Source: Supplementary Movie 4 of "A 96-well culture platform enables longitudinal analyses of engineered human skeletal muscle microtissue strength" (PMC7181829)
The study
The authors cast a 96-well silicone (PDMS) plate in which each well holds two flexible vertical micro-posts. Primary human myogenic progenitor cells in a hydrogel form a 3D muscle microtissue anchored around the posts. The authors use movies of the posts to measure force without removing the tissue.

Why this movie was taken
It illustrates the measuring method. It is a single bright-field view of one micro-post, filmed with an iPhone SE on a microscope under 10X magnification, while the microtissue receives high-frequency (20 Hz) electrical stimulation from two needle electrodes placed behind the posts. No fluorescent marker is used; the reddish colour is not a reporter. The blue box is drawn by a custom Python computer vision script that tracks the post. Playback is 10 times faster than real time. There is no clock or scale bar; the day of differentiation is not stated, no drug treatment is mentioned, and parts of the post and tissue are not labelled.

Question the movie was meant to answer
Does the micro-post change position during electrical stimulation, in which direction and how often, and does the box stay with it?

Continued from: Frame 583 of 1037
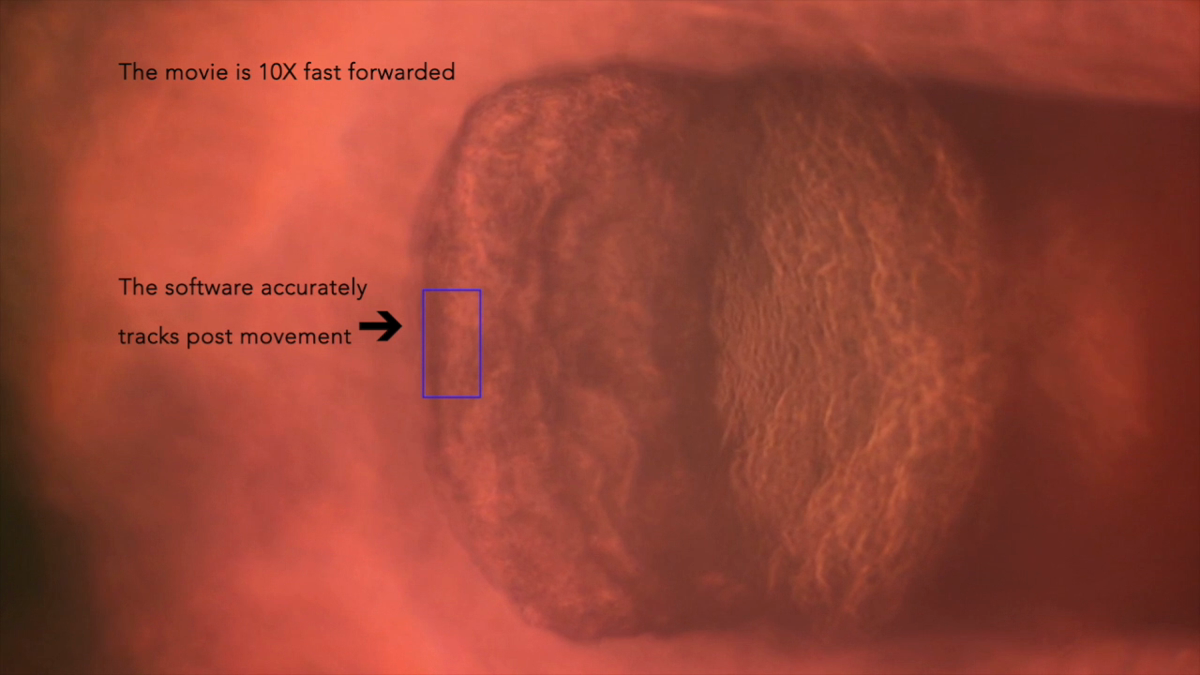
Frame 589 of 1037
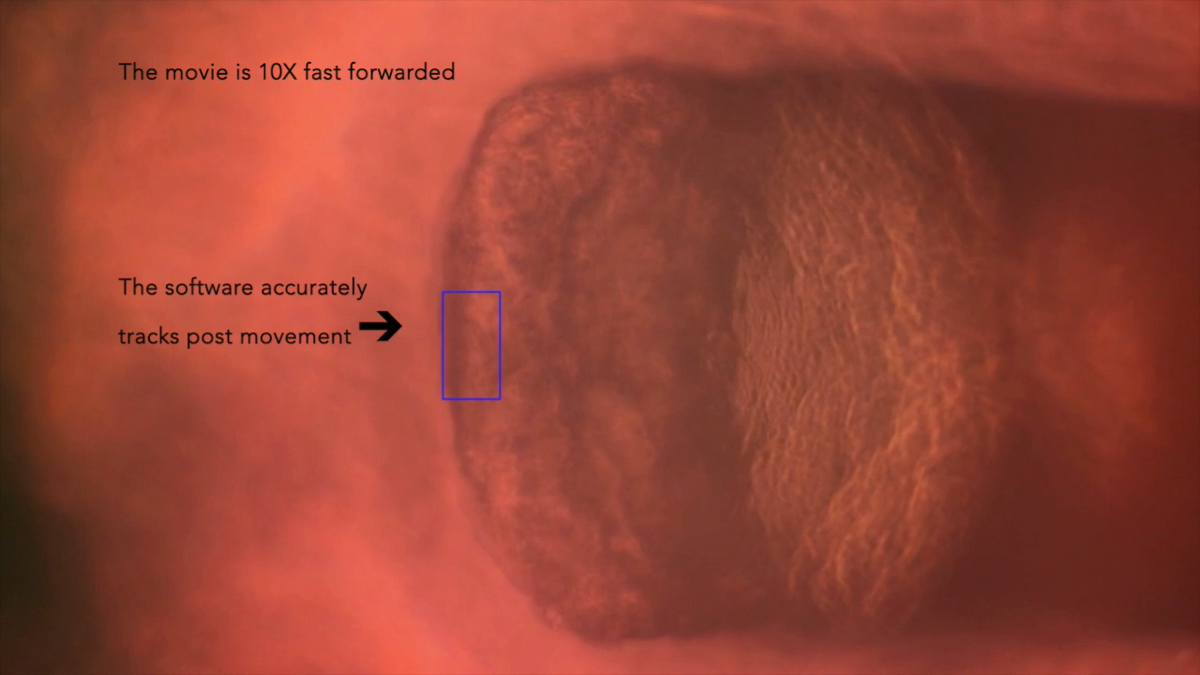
The muscle tissue contracts a third time, bending the post toward the dark band in the strong pull whose start appeared in the last frame. The post's outer edge advances by slightly more than a third of the box's width and is still moving quickly at the end. The ridged surface travels as far while the surroundings stay still, so drift cannot explain this movement. The box stays on the edge, which sharpens, probably as the post tilts through focus.

A new stimulus train has probably reached the myotubes, releasing calcium and recruiting cross-bridges faster than the post can restretch the tissue. The tissue remains excitable, but it develops force more slowly: the fastest step is about a third smaller than in either earlier pull. Fewer myotubes recruited at once, less calcium per pulse, or the slack already taken up by the small pull just before could each explain this. The peak has not been reached, so weaker force is not yet established.

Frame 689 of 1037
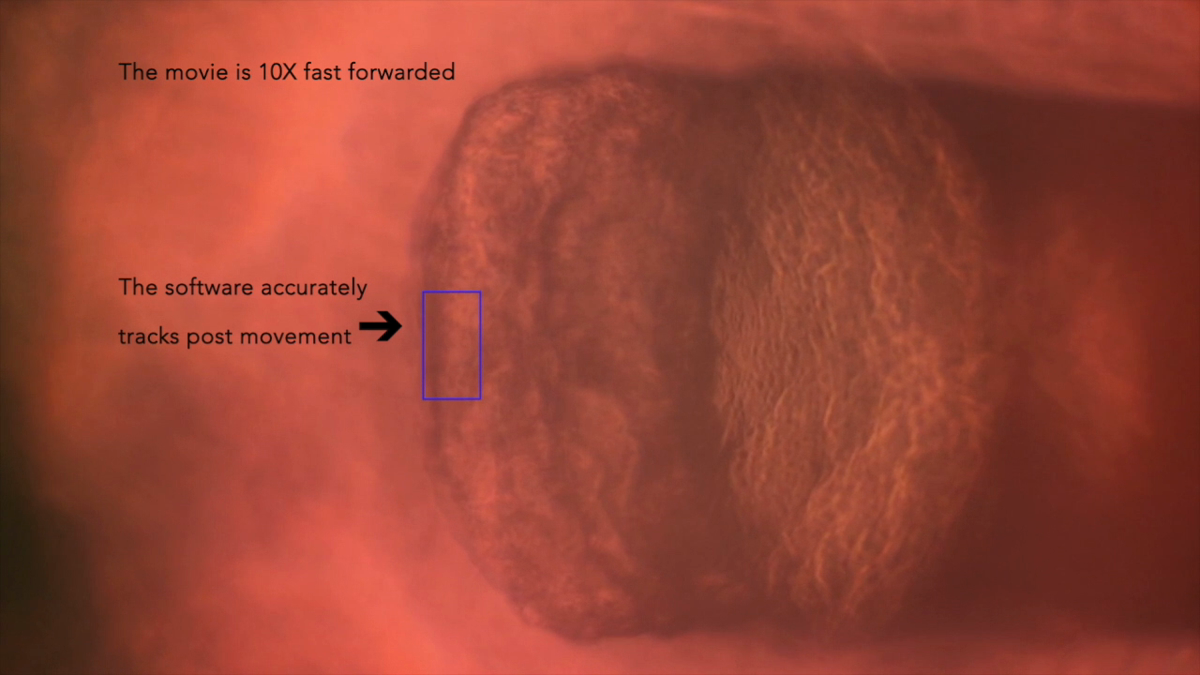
The muscle tissue completes its third contraction and then relaxes, giving a third pull-and-recoil cycle. The post's outer edge advances by nearly another half of the box's width toward the dark band, mostly early, then creeps to a peak. It then recoils by about four-fifths of a box width, fastest midway and slowing by the end. The ridged surface returns with it, and the box stays on the edge as that edge softens, probably from tilt through focus.

The plateau probably marks fused twitches balancing the post's elastic resistance; the recoil fits calcium reuptake and cross-bridge detachment as a pulse train ends.

Measured from the preceding rest, this pull is about nine-tenths of a box width, against nearly one for each of the first two. The peak position itself is also slightly nearer rest than in the second pull, so a raised starting point does not explain the difference. Together with the slower rise, this suggests mildly weaker force, perhaps early fatigue, although one smaller pull is thin evidence. The post is still slightly short of its resting position.

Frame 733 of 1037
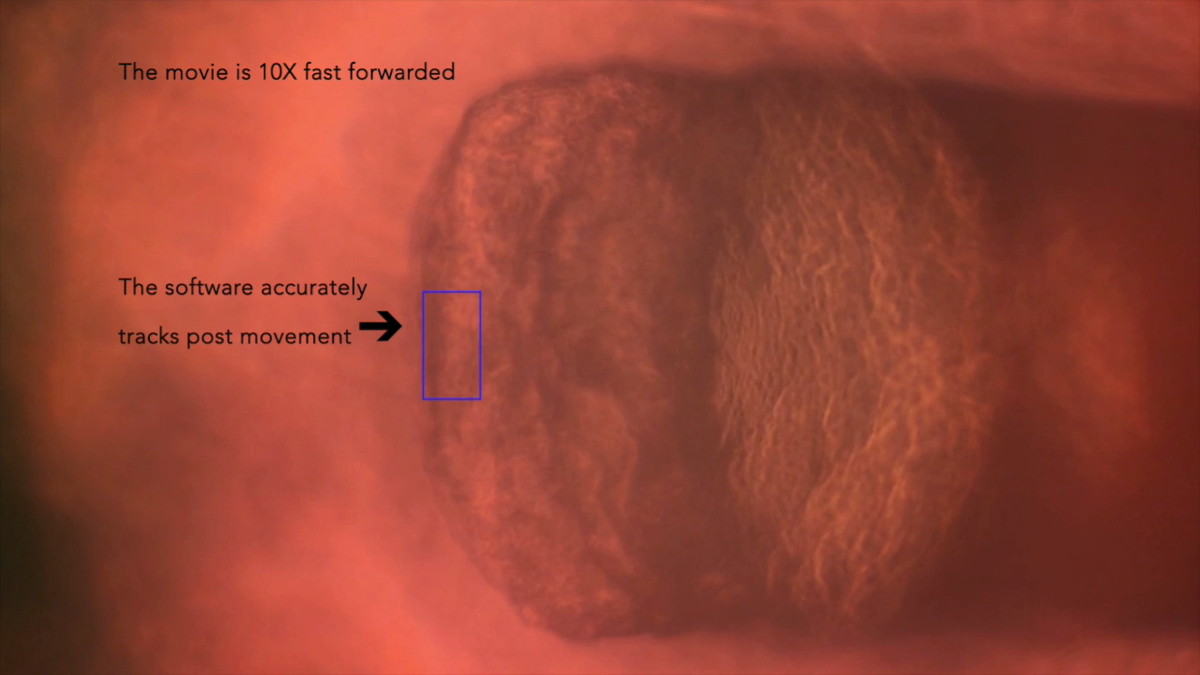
The muscle tissue finishes relaxing from its third contraction, and then makes a second small pull that begins to fade rather than a fourth full contraction. The post's outer edge recoils by less than a tenth of the box's width and nearly rests. It then moves toward the dark band by about the same amount within a few frames and slips back by over a quarter of that rise before the end. The ridged surface moves with it while the surroundings stay still. The box registers the rise but not the small slip back, which is finer than its steps.

The first recoil is probably the end of cross-bridge detachment plus viscoelastic recovery of the hydrogel, and the pause suggests that passive tension and the post's elasticity are nearly balanced.

A small pull of similar size and shape preceded the third contraction. Its recurrence, with a quick rise and slower decay, makes drift unlikely and hints at weak activation of some myotubes, spontaneous or stimulus-linked, or a repeated disturbance. The shift is far smaller than the earlier pulls, so it says nothing yet about fatigue; a fourth strong pull would test excitability again.

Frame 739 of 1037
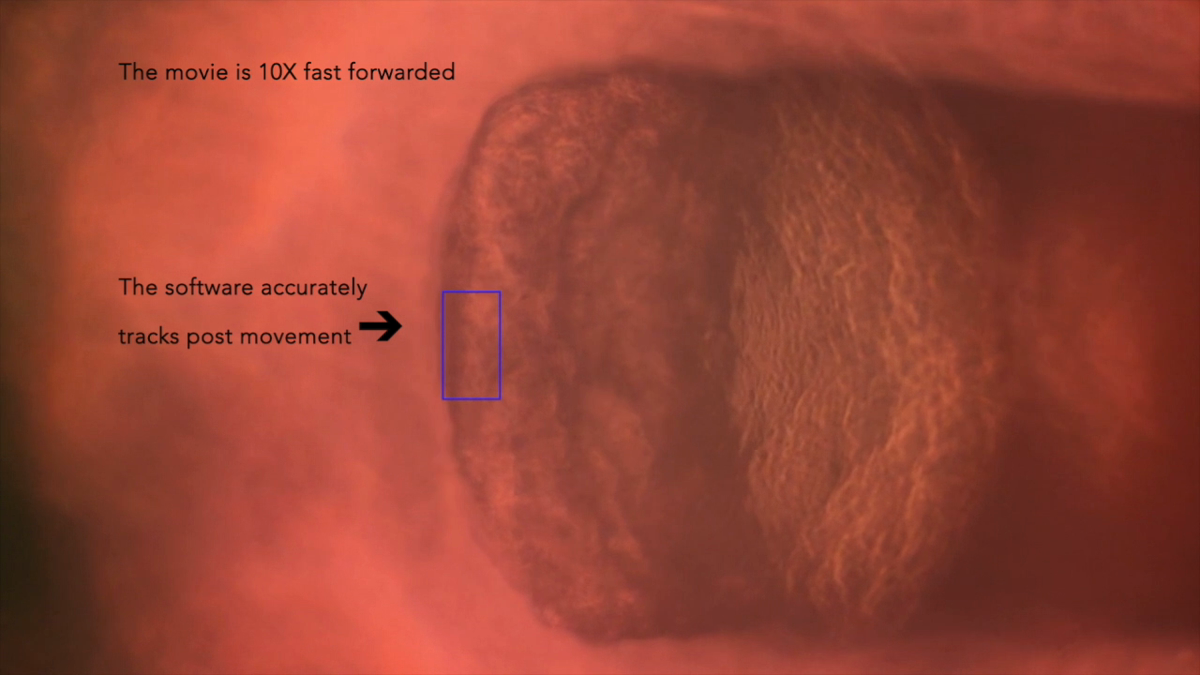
The muscle tissue contracts a fourth time, the strong pull needed to test excitability again. The post's outer edge moves toward the dark band by about a third of the box's width, fastest early and mid-interval. The ridged surface travels as far while the surroundings stay still, so the post itself is being displaced, and the box follows it.

A new pulse train has probably depolarised the myotubes, with calcium release recruiting cross-bridges faster than the post's elasticity can oppose them. The fastest step roughly matches the third contraction's and stays about a third below the first two, so the slower force development has not recovered during the rest, although the peak has not been shown.

The small pull just before was already relaxing when this one began, as before the third. It is therefore better read as a separate weak event than as the first part of this contraction. Weak early activation, perhaps of the most excitable myotubes, is more likely than random drift, but a mechanical disturbance tied to stimulation remains possible.

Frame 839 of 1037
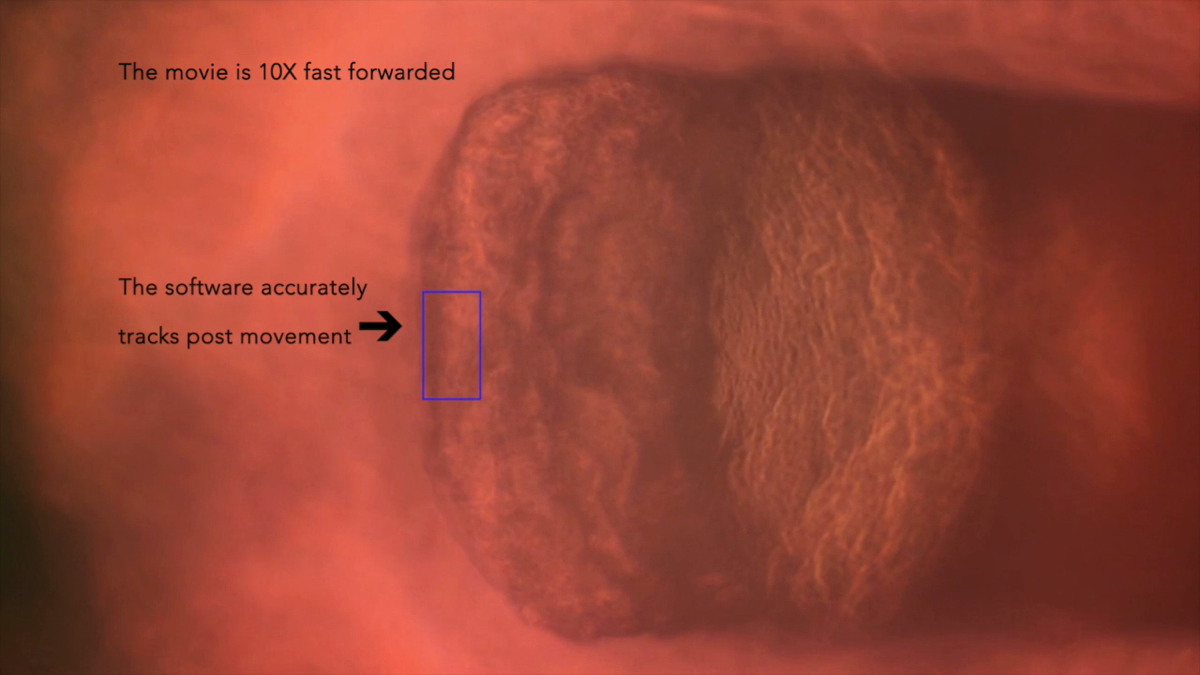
The muscle tissue completes its fourth contraction and then relaxes, repeating the cycle with a slightly smaller pull. The post's outer edge advances by nearly another half of the box's width toward the dark band, mostly early, then creeps to a peak as summed twitches probably approach balance with the elastic resistance of the post. It recoils by about four-fifths of a box width, fastest midway and slowing near the end. The ridged surface returns with it, and the box stays on the edge even as it softens, probably from tilt through focus.

Measured from the preceding rest, this pull is about 0.86 of a box width, below the third's 0.91 and nearly one for the first two. The peak is again a little nearer rest, and contraction lasts about as long as before, so neither a raised baseline nor a shorter contraction explains the loss. A small cumulative fall in force, as in fatigue, now looks more likely, although falling stimulus effectiveness could do the same. The recoil fits cross-bridges detaching as a pulse train ends, with the hydrogel's viscoelasticity probably drawing out the tail. The post is back about where this fast pull began, but may still be settling.

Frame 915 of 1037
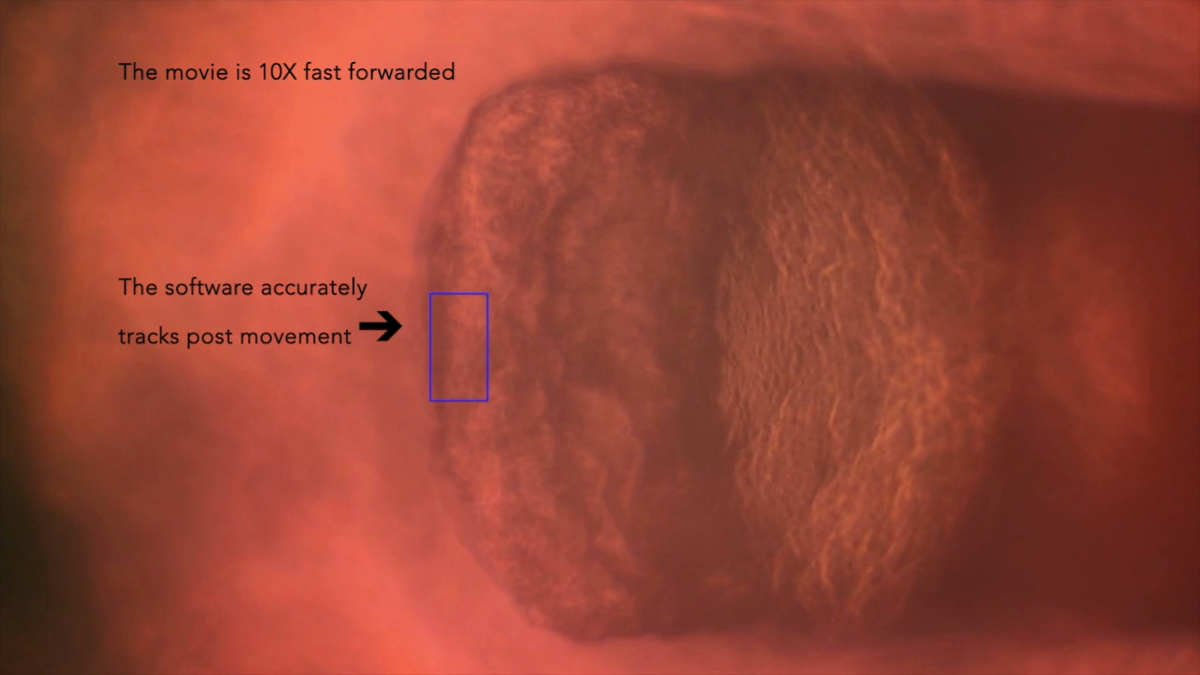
The muscle tissue makes two small pulls during a long rest and then begins a fifth full contraction. The post's outer edge settles back slightly, moves toward the dark band by about a fourteenth of the box's width, and relaxes completely. A second small pull of nearly the same size follows and has partly faded when the edge climbs sharply, by about a tenth of the box's width, in the last few frames. The ridged surface moves with the edge each time while the surroundings stay still, and the box stays on the edge.

The small pulls share the quick rise, slower decay and size of those before the third and fourth contractions. Here the first one dies away without a full contraction, so these events are not simply the onset of a strong pull. They may be spontaneous contractions or weak activation of the most excitable myotubes; a mechanical disturbance remains possible. Between them cross-bridges have probably largely detached, and passive tension balances the post's elasticity.

The final acceleration probably reflects calcium release recruiting many more cross-bridges. This rest lasts longer than the earlier ones, which fits irregularly timed, perhaps manually triggered, pulse trains better than a regular spontaneous rhythm.

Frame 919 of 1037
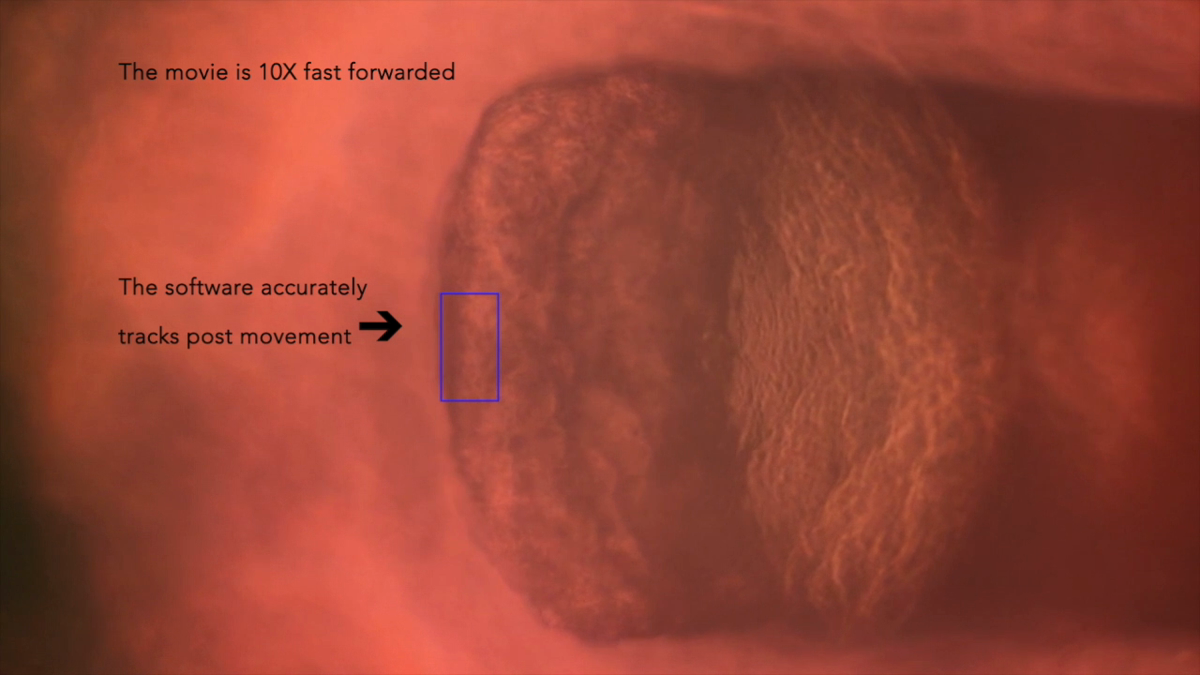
The muscle tissue is now clearly into its fifth contraction, which supports reading the late movement in the last note as its onset. The post's outer edge advances toward the dark band by about a fifth of the box's width, slowing only gently. The ridged surface moves as far while the surroundings stay still, so the post itself is bending, and the box stays on its edge.

A new pulse train has probably depolarised the myotubes again, with the early burst reflecting calcium release and rapid cross-bridge recruitment. The fastest step is the smallest of the five pulls, a little below the fourth and about two-fifths below the first two. The longer rest has therefore not restored the speed of force development. Fewer myotubes recruited together or less calcium released per pulse could produce this, and post position cannot separate them.

Measured from rest, the pull so far is slightly more than a third of a box width, under half the previous peak. Earlier contractions crept on well past this point, so its size does not yet show fatigue or an effect of the longer rest.

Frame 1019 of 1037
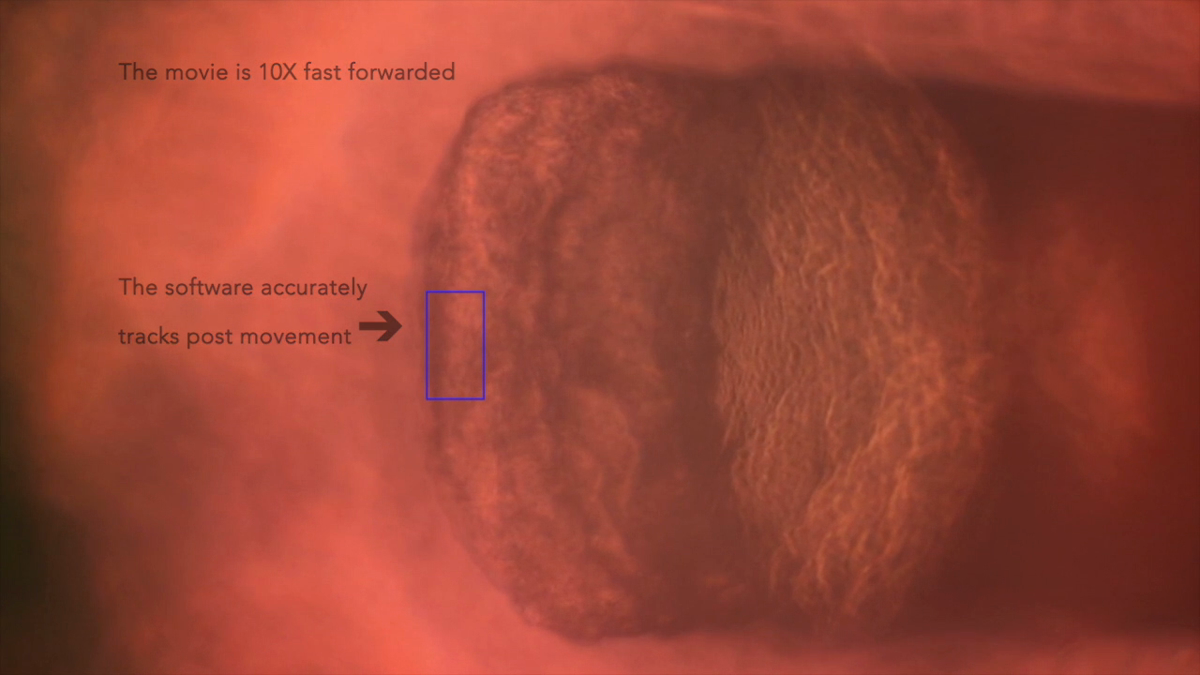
The muscle tissue completes its fifth contraction, the smallest of the series, and then largely relaxes. The post's outer edge advances by nearly another half of the box's width, mostly early, then creeps to a peak, where summed twitches probably approach balance with its elastic resistance. It then recoils by about seven-tenths of a box width, starting slowly, moving fastest midway and slowing by the end. The ridged surface returns too, and the box follows the edge as it softens, probably from tilt through focus.

Measured from rest, this pull is about 0.82 of a box width, continuing the fall from nearly one through 0.91 and 0.86. The longer rest did not reverse it, which fits slowly reversible fatigue or a loss of stimulus effectiveness better than a deficit that recovers within one rest. Excitation and calcium release remain repeatable, but the force reaching the post is declining by a few percent per contraction.

The recoil fits calcium reuptake and cross-bridge detachment. The post is still short of its resting position by about a tenth of a box width, so residual active force or viscoelastic hydrogel strain probably remains.

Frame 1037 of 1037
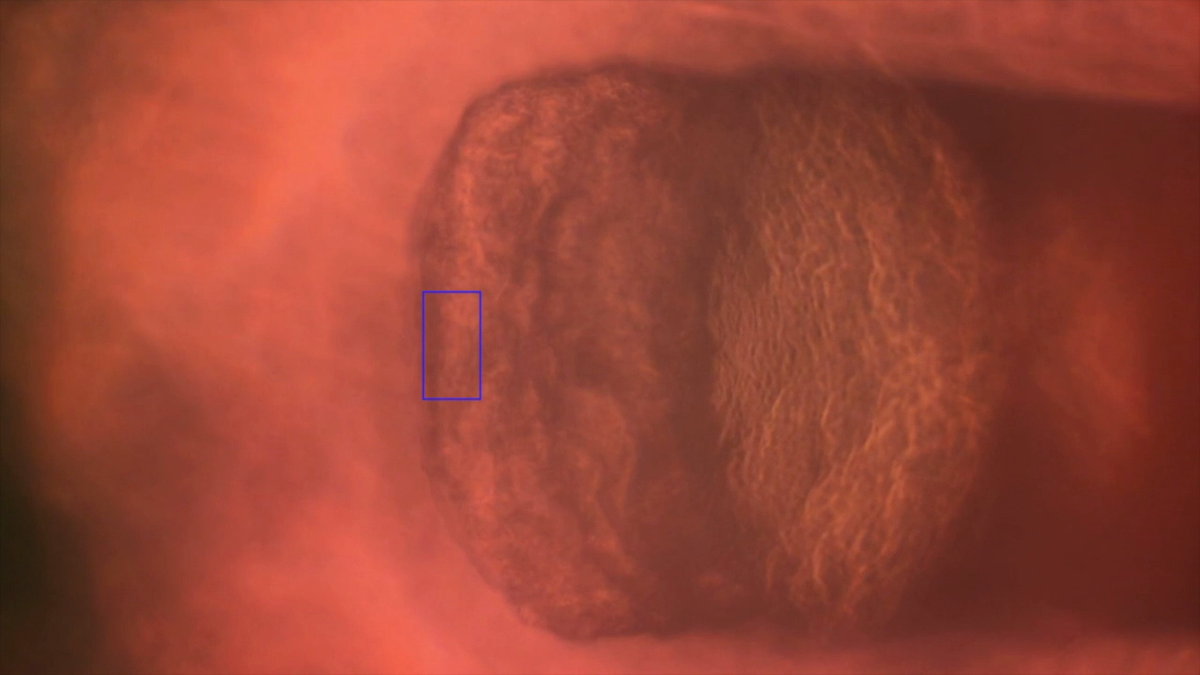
The muscle tissue has nearly finished relaxing from its fifth contraction, and the post is still creeping back as the movie ends. The post's outer edge and ridged surface recoil by about a sixteenth of the box's width, steadily slowing. The box stops early in the interval because the last movement is finer than its steps. The post ends within about a thirtieth of a box width of its position before this pull, so the shortfall noted last was mostly unfinished relaxation, probably the last cross-bridges detaching and viscoelastic hydrogel recovering. Passive tension and the post's elasticity are again close to balance.

Across the movie the post bends toward the tissue five times and recoils each time, with the box following throughout. The first two pulls are almost equal, and each later one is smaller, so that the fifth is about four-fifths of the first. Onset also becomes slower from the third pull. This favours a mild progressive loss of force, though fatigue is not proved. Without a stimulus marker, linking each pull to one 20 Hz train remains an inference, and without post stiffness and scale, displacement cannot be converted to force.

